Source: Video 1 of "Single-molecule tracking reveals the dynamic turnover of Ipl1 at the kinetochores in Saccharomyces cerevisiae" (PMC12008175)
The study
The authors image and track single molecules of Ipl1, the yeast Aurora kinase B, in live Saccharomyces cerevisiae to measure its binding and search behaviour at kinetochores and spindles during mitosis.

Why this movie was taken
It is a representative recording for the basic tracking of Ipl1 in otherwise unperturbed cells. The diploid strain is homozygous pdr5Δ (to retain dye), with heterozygous IPL1-HaloTag and CloverGFP-TUB1. Left panel, yellow: CloverGFP-Tub1 (tubulin), used to judge mitotic stage; printed labels mark prophase, metaphase and anaphase cells. Middle, magenta: Ipl1-HaloTag sparsely labelled with JF646 (30 nM, 30 min). Right: merge. The tubulin image may be a still reference; the paper does not say. Single focal plane, 'slow' regime: one frame per 200 ms, 50 ms exposure, so that fast-diffusing molecules blur out. The clock runs from 0 to 35.8 s; playback is 1x. Scale bar 5 µm. The logo at lower right is a video-editor watermark.

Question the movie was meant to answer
Where do single Ipl1 molecules appear in cells at different mitotic stages, and how long do they stay?

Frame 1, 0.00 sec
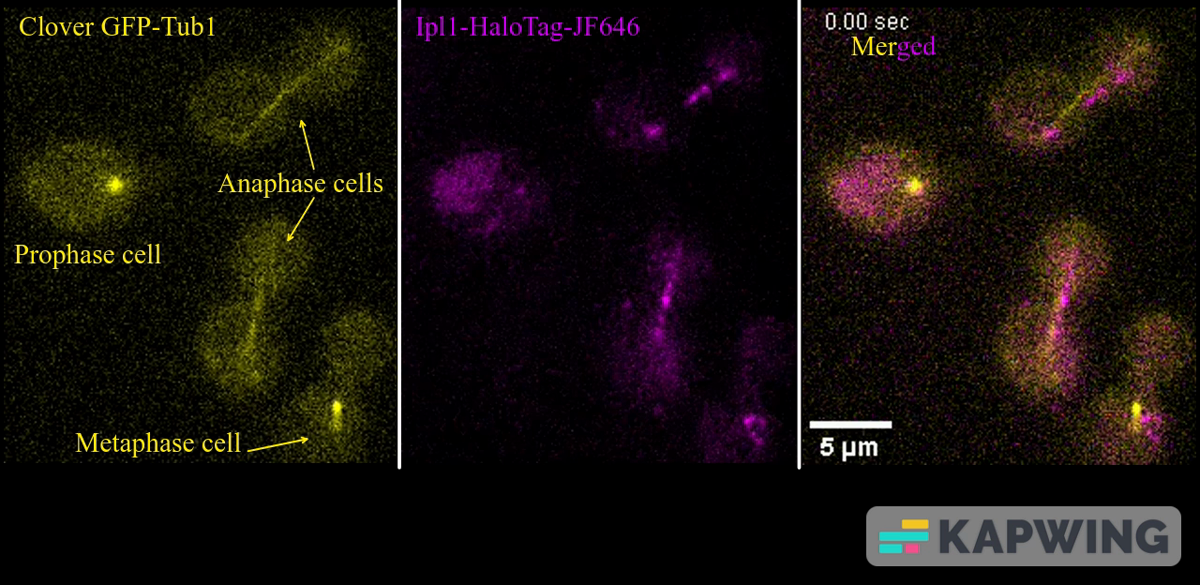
Ipl1 is the catalytic subunit of the chromosomal passenger complex, with Sli15, Bir1 and Nbl1. From other work, before anaphase it phosphorylates outer-kinetochore proteins, including Ndc80 and Dam1, releasing attachments that lack tension (PMC12170873). At anaphase, Cdc14 dephosphorylates Sli15 and the complex moves onto the spindle (PMC3928436). Here, sparse JF646 labelling and 50 ms exposures reveal Ipl1 that stays put, while freely diffusing molecules blur into haze, so each spot's lifetime reflects binding, cut short by bleaching or loss of focus.

The cells sit at different stages within closed nuclei. Both anaphase cells have stretched a thin spindle between mother and bud, and Ipl1 decorates it in discrete foci: one cell has its strongest focus mid-spindle, the other has foci along the bud-side half and another near the mother-side end. The metaphase cell has a short, dense spindle with a small Ipl1 cluster beside it. The cell outlines are displaced the same way between the two channels, by roughly half a micrometre, so this cluster probably lies on the spindle, where kinetochores and spindle microtubules are both candidate sites. The prophase cell has one compact tubulin focus, probably unseparated or barely separated poles. One weak Ipl1 spot sits at that pole, but most of its signal is a broad haze away from it, suggesting mobile protein, though free dye or autofluorescence could contribute. Several foci probably still contain multiple unbleached molecules.

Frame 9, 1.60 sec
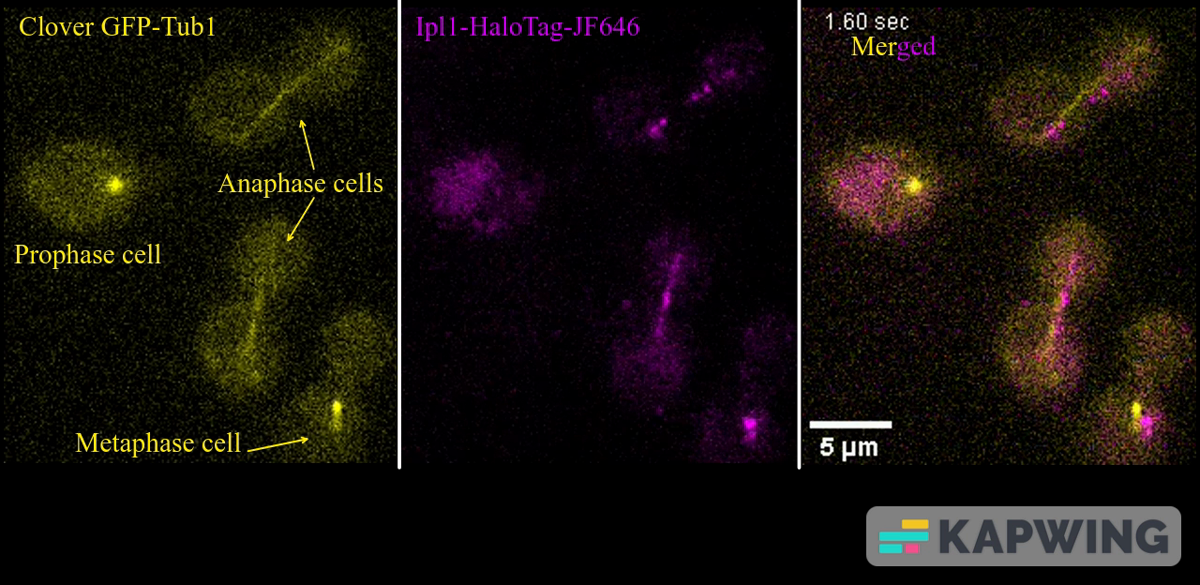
Ipl1 on the anaphase spindles is binding for at least a second or two, long enough to stand out from the mobile pool. In the lower anaphase cell, the strong mid-spindle focus persists throughout at nearly the same place, fitting a passenger complex held on overlapping interpolar microtubules, although several molecules sharing the site could hide individual exchanges. In the other anaphase cell, the paired bud-side foci also persist. On its mother side a second focus, faint from 0.2 s, strengthens about 0.8 µm budward of the first and outshines it by 1.6 s. The first focus does not move, so a new arrival is likelier than one focus splitting.

Metaphase Ipl1 mixes steady and restless binding: one bright focus stays within about 0.2 µm throughout, while dimmer neighbours up to about 1 µm away rearrange from frame to frame. Exchange of molecules among close sites, perhaps kinetochores, would do this; kinetochore movement could contribute. Prophase Ipl1 is mostly diffuse but also holds a spot at the pole for the first 1.4 s. The tubulin image is identical in every frame, a still reference, so it cannot show whether the spindle moved with these spots.

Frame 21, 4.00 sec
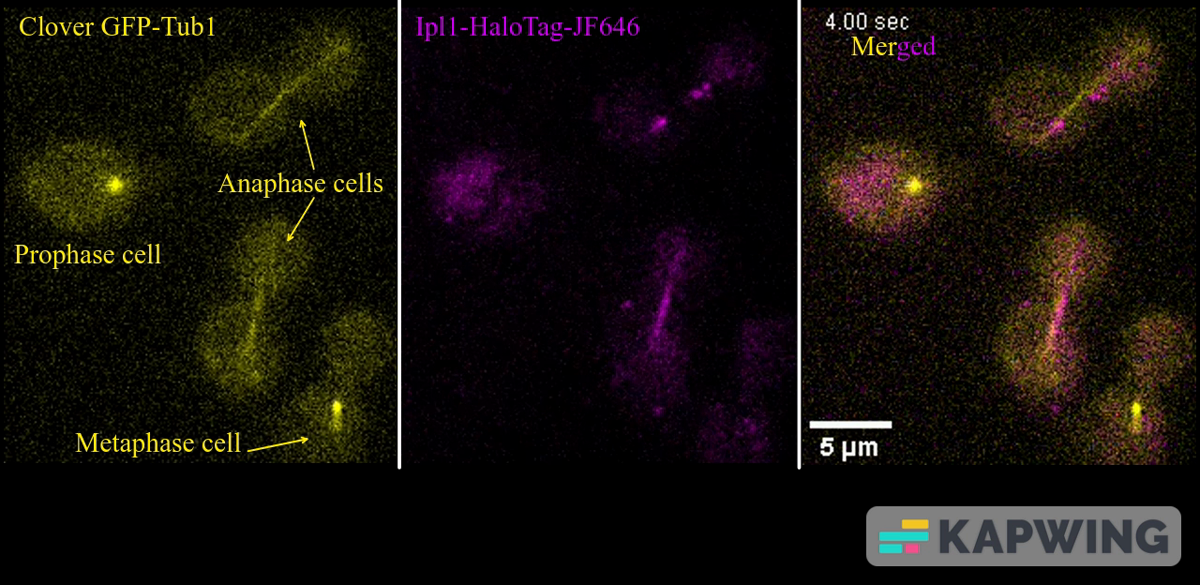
Metaphase Ipl1 loses most of its bright bound pool over these 2.4 s. The cluster opens into a short row of spots by 2.0 s and thins to one bright spot by 3.6 s, which vanishes between 3.8 and 4.0 s. A dimmer spot remains at the site of the original main focus. Molecules may have unbound one site at a time, perhaps from kinetochores, or bleached. A whole cluster leaving the focal plane fits less well, because the dim spot stays behind.

In the lower anaphase cell, Ipl1 stays on the spindle but changes its main site: the mid-spindle focus dims while another brightens about 0.7 µm mother-side and becomes the brighter by 3.6 s, the two blending into a streak by 4.0 s. Molecules sliding, exchanging or bleaching could all do this, so spindle occupancy outlasts that focus. In the other anaphase cell, bud-side foci shift and briefly form a longer row. The mother-side pair ends as one spot because the poleward member fades by 4.0 s while the budward one stays in place, so this is loss rather than merging. Prophase Ipl1 remains mostly diffuse, with weak spots in the pole half of the cell.

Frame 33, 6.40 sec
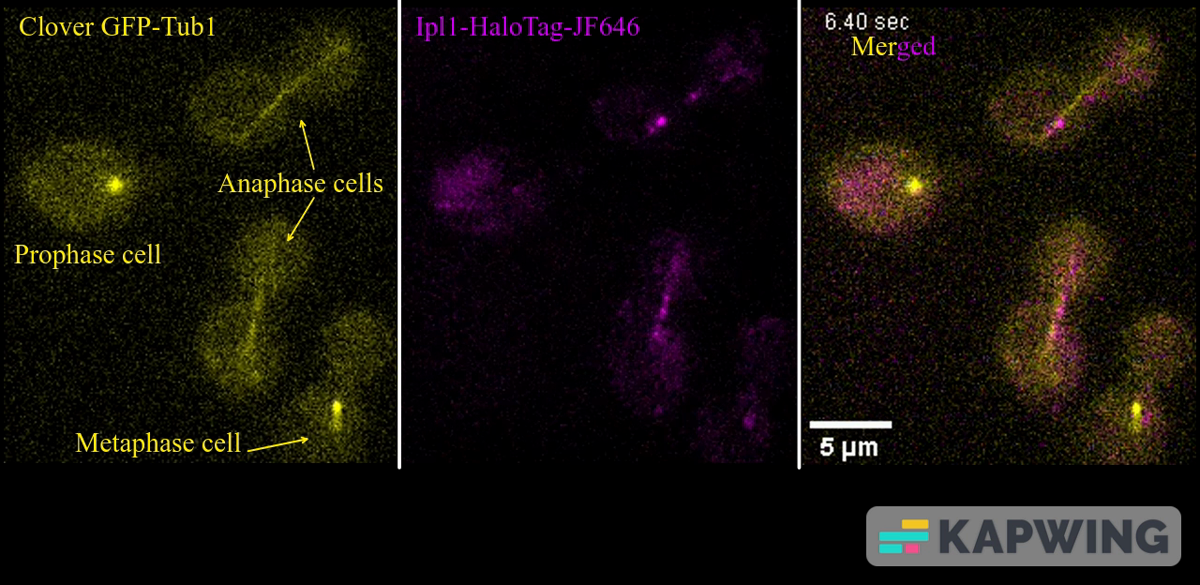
Metaphase Ipl1 is held at a dim site that never empties over these seconds, with brief bright events on top. The dim spot left at 4.0 s stays within about 0.2 µm through most frames to 5.4 s, another spot brightens about 0.5 µm away at 5.6 s, and signal flickers through 6.4 s. New molecules may have bound close by, perhaps at kinetochores. Because the dim site is continuous, the earlier loss was partial, and motion of the whole cluster through focus is less likely as the only cause.

In the lower anaphase cell, Ipl1 stays on the spindle, but the streak breaks into a row of foci, led by the newer mother-side one. The spindle probably carries several binding sites, which stand out as bleaching or unbinding thins the labelled population. In the other anaphase cell, the mother-side focus persists while the bud-side row spreads and dims, ending with one clear spot near mid-spindle and weaker signal in the bud.

Prophase Ipl1 forms short-lived spots on the pole side at 4.4 and 5.2 s, suggesting brief binding, and from 6.0 s one holds at the pole. The brighter haze lies about 3 µm from the pole, so calling it mobile nuclear Ipl1 now seems less secure; vacuolar dye or autofluorescence is plausible.

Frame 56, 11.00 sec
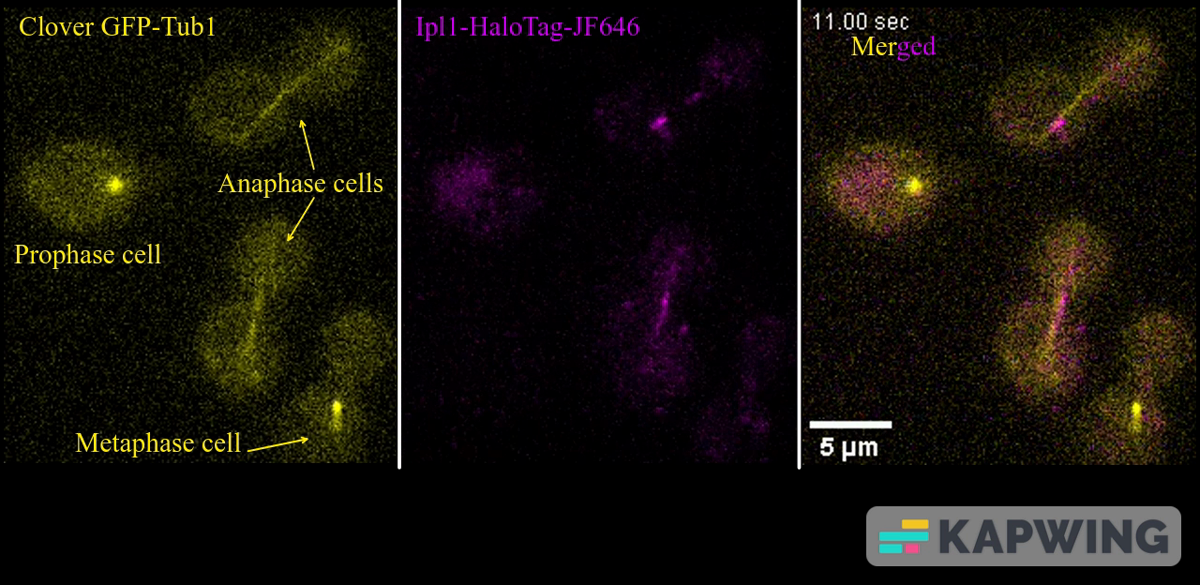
Metaphase Ipl1 keeps flickering around the same site. It is weak by 7.2 s, bright from 7.4 to 8.2 s, and at 8.8 s two foci stand about 1 µm apart, the brighter one for a single frame. The dimmer, original site stays occupied to 9.6 s and is faint, amid a few brief spots, by 11.0 s. Short visits beside a longer-held site fit repeated binding at neighbouring sites, though focus changes could add to the flicker. The 8.8 s spot lies over 1 µm from the imaged spindle, still about 0.8 µm off it once the channel offset is allowed for, so it may not be on the spindle.

In the lower anaphase cell, the mother-side midzone focus holds almost in place to 10.8 s, then weakens abruptly at 11.0 s, leaving a neighbour about 0.6 µm budward as the brightest site. Loss of one or a few molecules would do this. A dim spot also settles at the mother cell's margin near the neck, about 1.5 µm off the spindle. In the other anaphase cell, the mother-side focus persists but lengthens and at times looks double, while bud-side foci briefly form a row again around 8.0 s, then weaken.

Prophase Ipl1 stays at the pole from 6.4 to 9.4 s with little interruption and returns at 10.2 s. Budding yeast centromeres cluster near the spindle pole (PMC4086815), making kinetochore binding plausible, though unproven without a kinetochore marker.

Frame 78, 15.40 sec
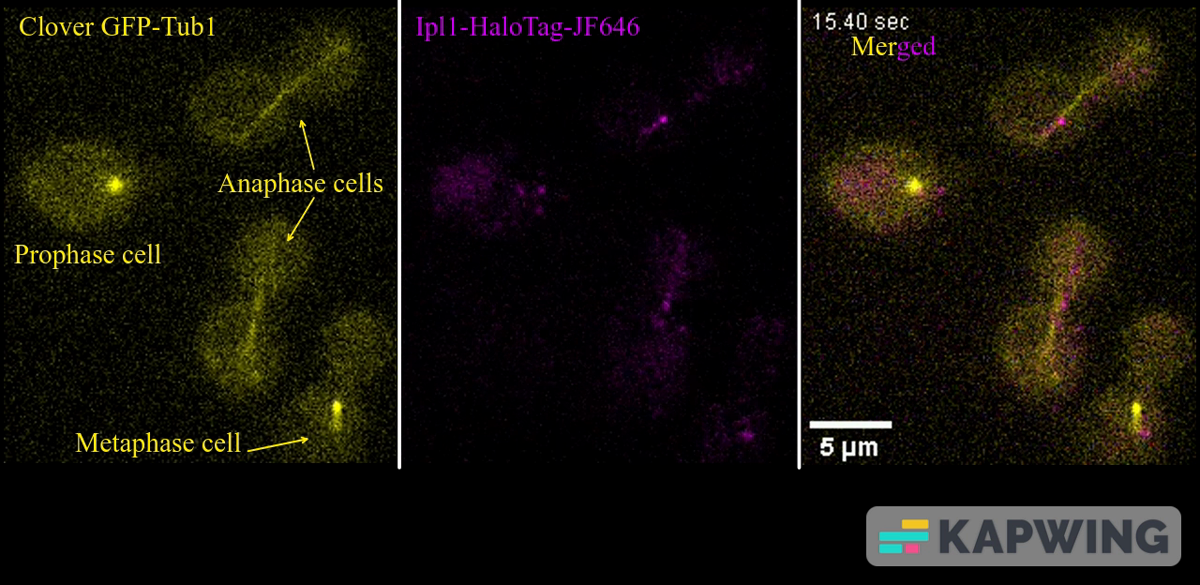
Prophase Ipl1 now forms its most numerous bound foci so far. The flickering spot at the pole is joined by a second by 14.6 s and a third by 15.4 s, on the side away from the broad haze. The inner spot lies about 0.3 µm from the pole once the channel offset is allowed for, close enough for clustered kinetochores. The outer two lie roughly 1.5 and 1.9 µm away, near the cell edge. That exceeds any misregistration, so they may not be kinetochore-bound.

Metaphase Ipl1 brightens again: a focus peaks at 13.2 s over 1 µm from the imaged spindle, gives way to two foci by 13.8 s, fades by 14.6 s and returns closer to the spindle by 15.2 s. The dim site on the spindle stays visible through most of this, so Ipl1 probably visits neighbouring sites rather than leaving altogether.

In the lower anaphase cell, the central streak shortens and breaks into a few weaker foci as labelled Ipl1 bleaches or unbinds. The spot at this mother cell's margin persists throughout, well off the spindle, so long residence alone does not identify spindle binding. In the other anaphase cell, one mother-side focus persists almost in place while a fainter tail changes beside it, aligning toward the mother-side pole by 15.4 s. This suggests a stable site with more changeable neighbours, possibly sliding or exchanging.

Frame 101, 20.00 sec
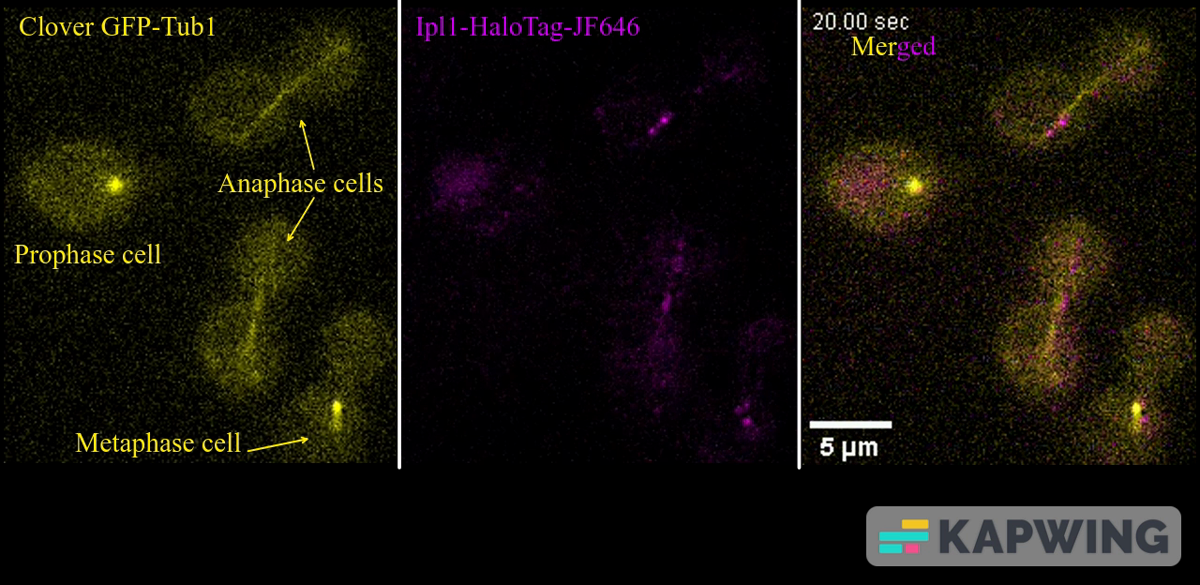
Metaphase Ipl1 stays visibly bound for longer than in its earlier bright phases. A focus is present in every frame from 15.6 s and between 17.0 and 18.4 s is bright, compact and nearly motionless. A second focus appears beside it by 18.8 s, and the two stand about 1 µm apart and unequal at 20.0 s. Kinetochores moving apart, or molecules binding at a neighbouring site, could explain the pair. A weak spot also lingers from 15.8 to 17.6 s in the adjoining cell body, over 4 µm away.

Prophase Ipl1 drops from three spots to two. The outer survivor vanishes between 18.2 and 18.4 s without dimming first, as expected when one or a few molecules unbind or bleach, while the spot at the pole stays bright to about 19 s and is weak at 20.0 s. This gives binding of roughly three seconds at the outer site and longer at the pole. The broad haze persists meanwhile, so it probably reflects a separate or continually mixing pool.

In the lower anaphase cell, the central focus holds its place with only modest brightness changes. A weaker focus about 1.1 µm mother-side, which has crept roughly half a micrometre or more toward the midzone since about 8 s, is gone by 19.4 s; a slowly sliding molecule is one possibility. In the other anaphase cell, a second spot is established from 16.0 s about 1 µm poleward of the stable one, where Ipl1 was bound at the start.

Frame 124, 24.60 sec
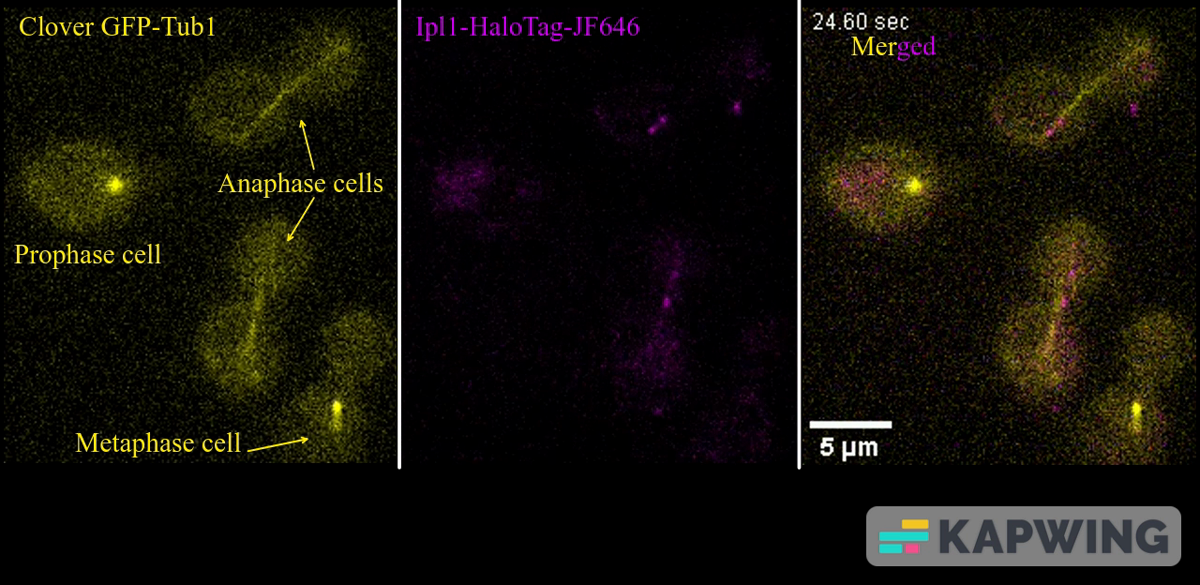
Ipl1 keeps its most durable binding on the anaphase spindles and can be replenished there. In the lower anaphase cell, the main midzone focus sits 0.3 to 0.5 µm further budward from about 21 s and brightens through 22.4 s before weakening again, so molecules probably arrived or gathered there. A weaker focus nearly 2 µm budward stands out at 23.8 s and persists, consistent with several midzone sites exchanging molecules. In the other anaphase cell, the mother-side spots trade prominence without moving: the budward one halves abruptly at 22.4 s while the poleward one stays bright, then both are similar at 24.6 s. Either site can therefore gain or lose signal. Ipl1 also forms a focus toward the bud end of this spindle from 23.0 to 24.4 s.

Metaphase Ipl1 cycles faster, nearly vanishing at 21.6 s, returning as a doublet at 22.4 s and fading to haze by 24.6 s, from rebinding or movement through focus. A weak spot in the adjoining cell body, seen at several times from 22.2 to 23.4 s, lies over 4 µm away, too far for that cluster.

Prophase Ipl1 is mostly haze, with a weak, flickering spot still at the pole. The bright spot outside the upper bud at 24.2 and 24.6 s is off the spindle, probably stray dye.

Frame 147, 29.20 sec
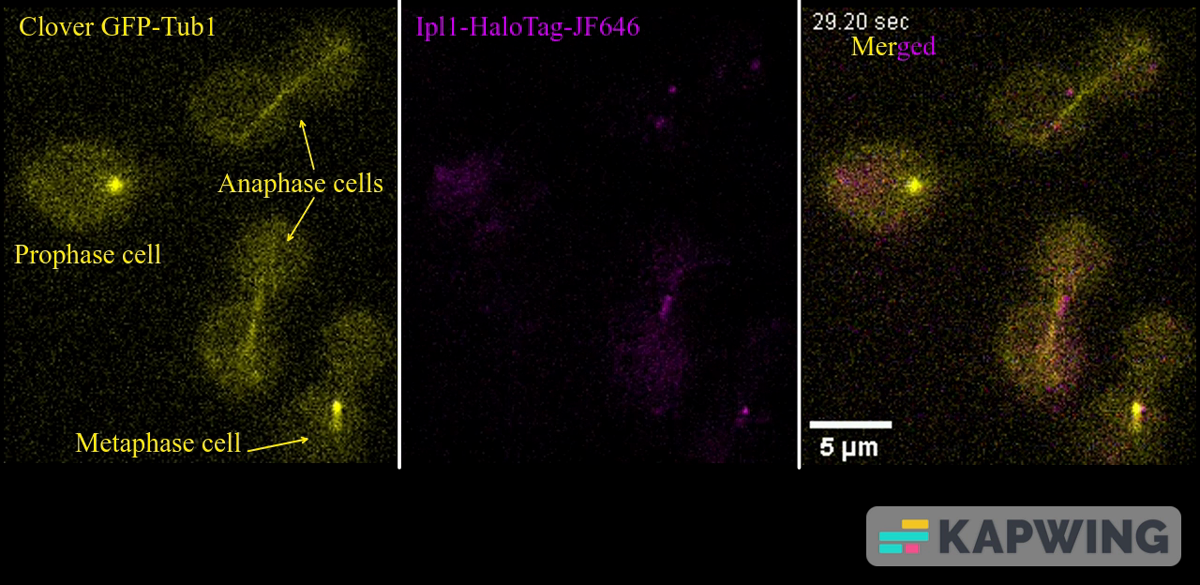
Metaphase Ipl1 changes sites in sequence, with a firm bright phase. A spot holds from 24.8 to 26.0 s at the end of the spindle nearer the adjoining cell body. A second, compact focus then turns on about 1.3 µm away, bright from 26.2 to 27.8 s, and dims by 28.4 s. From 28.8 s a third focus shines back toward the first end, closer to the imaged spindle. Successive binding at different sites, perhaps kinetochores along the spindle, fits better than one cluster simply moving in and out of focus, although motion within the nucleus could contribute.

In the lower anaphase cell, central Ipl1 spreads into a mother-side tail at 25.4–26.2 s, breaks up, then gathers into a bright bar about 1 µm long by 29.2 s. Molecules probably redistribute or exchange within the midzone while its occupancy persists; the weaker budward focus fades.

In the other anaphase cell, an extra focus appears further budward at 25.2–26.2 s; by 27.0 s the main signal is one focus between the two former mother-side sites, with a weak poleward remnant, through sliding or exchange. It is dim at 29.2 s. A new spot over 2 µm budward lies off the imaged spindle, so its binding site is uncertain, and Ipl1 also shows again at the bud end of the spindle at 28.8–29.2 s. Prophase Ipl1 keeps only a weak, flickering spot near the pole.

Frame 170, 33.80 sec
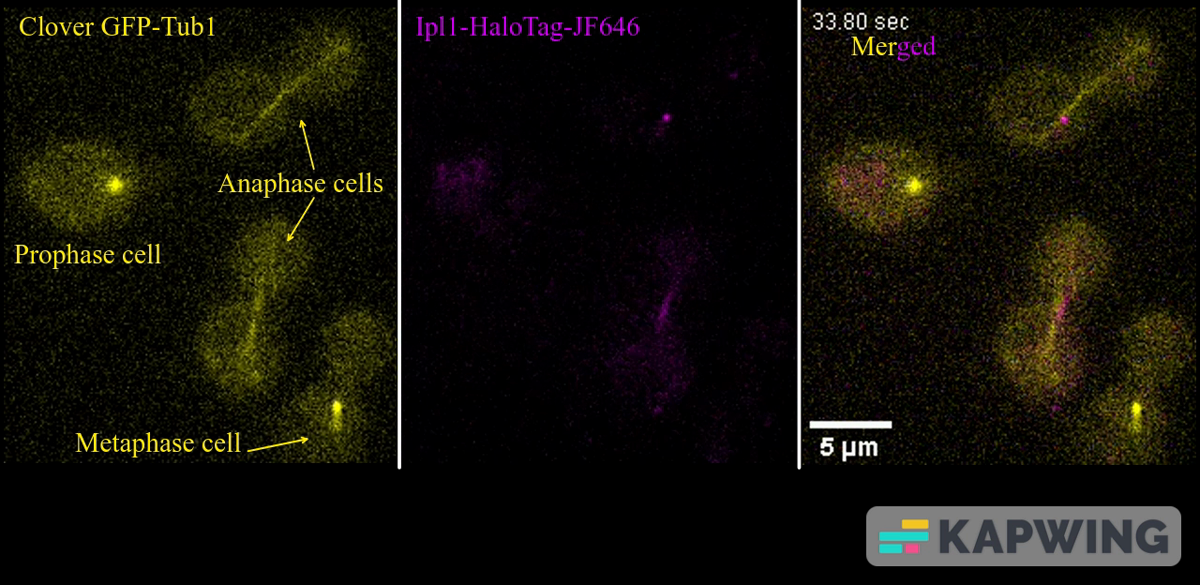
Ipl1 slides or hops along the upper anaphase spindle and then settles into its steadiest binding. The dim mother-side focus regains signal, shifts about 0.7 µm budward between 30.2 and 30.8 s, then stays almost in place through 33.8 s, brightest near 33.0 s. One focus moving along the microtubules and an exchange between neighbouring sites would look alike at 200 ms per frame. It may be one or a few molecules; only single-step bleaching could show how many. The off-spindle spot seen at 29.2 s does not disappear for good: it dims by 30.0 s but reappears weakly at the same place several times to 33.4 s, as at a fixed site away from the spindle.

In the lower anaphase cell, the central bar breaks into two foci, then alternates between a short bar and a streak, ending as a smoother streak 2–3 µm long. Ipl1 probably slides or exchanges within the midzone, whose occupancy again outlasts any one focus.

Metaphase Ipl1 separates into neighbouring spots at 30.0 s and fades by 30.8 s. From 32.2 to 33.4 s brief spots alternate between two places about 2.5 µm apart, so these are separate binding events or moving molecules rather than one flickering focus, and the cell ends as haze. Unbinding, bleaching and focus loss remain indistinguishable. Prophase Ipl1 remains diffuse, with only faint spots at the pole before about 31 s.

